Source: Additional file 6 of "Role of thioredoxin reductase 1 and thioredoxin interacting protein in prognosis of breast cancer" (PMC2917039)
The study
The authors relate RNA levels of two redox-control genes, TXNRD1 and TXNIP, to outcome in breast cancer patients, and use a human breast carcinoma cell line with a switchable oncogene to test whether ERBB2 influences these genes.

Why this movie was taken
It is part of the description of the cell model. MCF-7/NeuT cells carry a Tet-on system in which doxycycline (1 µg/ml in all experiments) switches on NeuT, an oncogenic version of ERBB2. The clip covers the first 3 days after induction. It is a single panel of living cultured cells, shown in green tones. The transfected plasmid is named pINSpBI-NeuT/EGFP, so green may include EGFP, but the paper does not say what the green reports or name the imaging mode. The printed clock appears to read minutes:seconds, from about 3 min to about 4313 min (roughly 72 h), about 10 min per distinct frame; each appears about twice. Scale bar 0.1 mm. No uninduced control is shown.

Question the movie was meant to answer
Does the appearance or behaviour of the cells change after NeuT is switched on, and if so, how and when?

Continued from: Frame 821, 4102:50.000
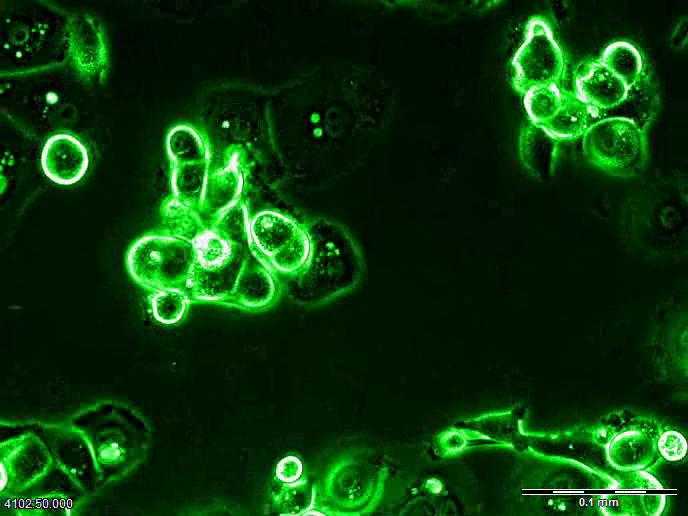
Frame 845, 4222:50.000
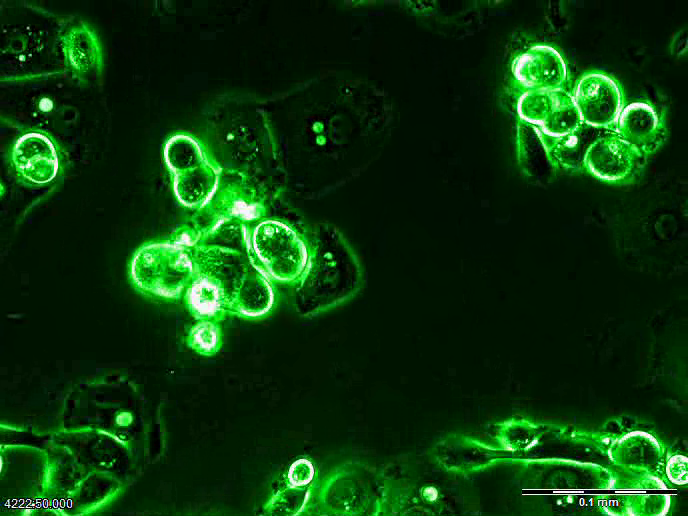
The island is now moving its compact granular body out of the centre toward a free edge. The body drifts slowly until about 69.7 h, then shifts nearly 20 µm in 40 minutes and ends at the lower margin, uncovering a flat, intact-looking cell. It stays whole, so it was probably a rounded cell or intact corpse riding on its neighbours, squeezed outward by their contraction. The lower-left sphere is displaced outward and becomes coarse and bright.

The cycling upper-lobe cell retracts its arm into a sphere by 69 h, brightens, then thins into a granular patch with a bright, ragged clump by 70.4 h. This could be another respread or blebbing death.

At bottom right, the anchored knob flattens back into a sheet, while the upper-right cells round into distinct, still touching spheres. The upper-left oval gains an internal curved boundary from about 69 h, perhaps a large vacuole or folded lobe; no daughters separate.

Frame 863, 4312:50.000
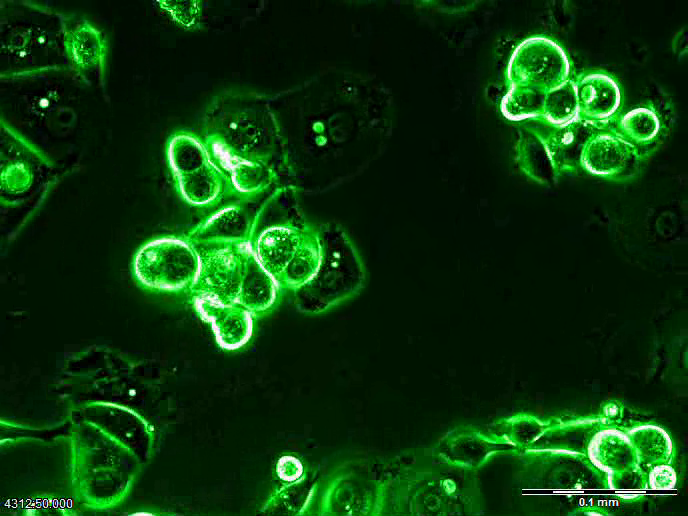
At three days the cells are still cycling between contraction and spreading, with their adhesion still dynamic. The upper-lobe cell draws in its granular sheet, becomes a small sphere by about 71.7 h, then extends a bright arm within 10 minutes, so my blebbing-death alternative looks unlikely. It ends separated from the island, beside the flat cell.

The upper-left oval, rounded ever since it drifted in some 37 hours earlier, opens its bright rim at about 70.4 h and flattens between its neighbours within 20–30 minutes, so even a barely anchored cell had kept its ability to spread. Its inner boundary is revealed as a separate round body about 20 µm across, left within or on the flattened cell; a large vacuole or an engulfed cell is likelier than a folded lobe.

The displaced lower sphere rejoins the margin within 20 minutes and later appears as a smooth, cell-sized body beside granular material, suggesting a live cell carrying debris, though their identities blur during contact. At the right tip, two overlapping contours reappear, again arguing against fusion.

Overall, initially spread islands became mostly domed or rounded clusters alongside persistent large flat cells, with few clear divisions. This fits NeuT altering cytoskeletal tension and growth, but without an uninduced control, the movie cannot establish cause.

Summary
MCF-7 cells balance grip on the substrate, E-cadherin junctions (known from other work) and cortical actomyosin tension. Doxycycline switches on NeuT, whose kinase signalling could shift that balance. At 3 min the cells form flat, joined islands with blunt protrusions at free edges. By 9 h some cells move singly, and rounded cells have divided at about 0.9 and 4.7 h; a third clear division comes at 19.7 h. From about 9 to 25 h the main island thickens into a compact cluster of domes, while a minority stays flat. By 32–35 h clefts appear between domes. Rounding can take only 20–40 minutes per cell, as near 36 h, yet it reverses: spheres respread near 22 and 38 h, an upper-lobe cell spreads and retracts within about two hours near 66–68 h, and an oval that had stayed round for some 37 hours flattens at 70.5 h. Other cells stay pinned and form concave arcs. Refractile globules in flat cells enlarge from about 54 to 58 h and break up at 58–60 h. At 72 h, rounded clusters and broad flat cells coexist.

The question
Partly. Appearance and behaviour clearly change: the flat islands at 3 min have become a domed cluster by 1912 min, a looser, lobed one by 2932 min, and rounded clusters beside large flat cells at 3682 and 4312 min. The bright halo that marks thick cells covers about 0.4% of the field until 8 h, 1% at 12 h, 2.4% at 20 h and 7% at 72 h, over a background that changes little. The onset at about 8–12 h is plausible for NeuT accumulation, and individual cells keep switching between contraction and spreading. How NeuT would cause this is not shown; altered adhesion and actomyosin tension are inferred from shape. Cause is not established, because there is no uninduced control, NeuT is not measured, and light or culture stress remain possible. The green looks like tinted phase contrast, so it cannot be read as EGFP expression.

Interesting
First, neighbouring cells take opposite fates. Persistent flat cells look much broader than the starting cells, with granules around the nucleus and no visible division, while others round up. This could mean senescence, which active HER2 signalling induces in MCF-7 cells in other work (PMC4532141), or unequal NeuT levels. I am confident of the split, not its cause. Compare NeuT staining with senescence-associated β-galactosidase, p21 and EdU, with and without doxycycline.

Second, rounding is fast and reversible, even after more than a day, and cells in clusters often keep contact. Tension may cross an adhesion threshold, since partial de-adhesion triggers cortical contraction and rounding in HeLa cells (PMC10165398). I am fairly sure of the behaviour, moderately of the mechanism. Image myosin light chain, paxillin and E-cadherin live, and inhibit ROCK or ERBB2 kinase.

Third, globules in two flat cells coarsen, then break up within about an hour of each other, one from a single body about 20 µm across, while an adjacent cell's globules barely change. Endolysosomal or engulfed-cell vacuoles are likelier than lipid droplets, but my confidence is low to moderate, and light damage could contribute. Test with LAMP1, LysoTracker, a lipid dye, a membrane label for engulfed cells and PIKfyve inhibition, and include doxycycline-treated parental cells and a lower light dose.

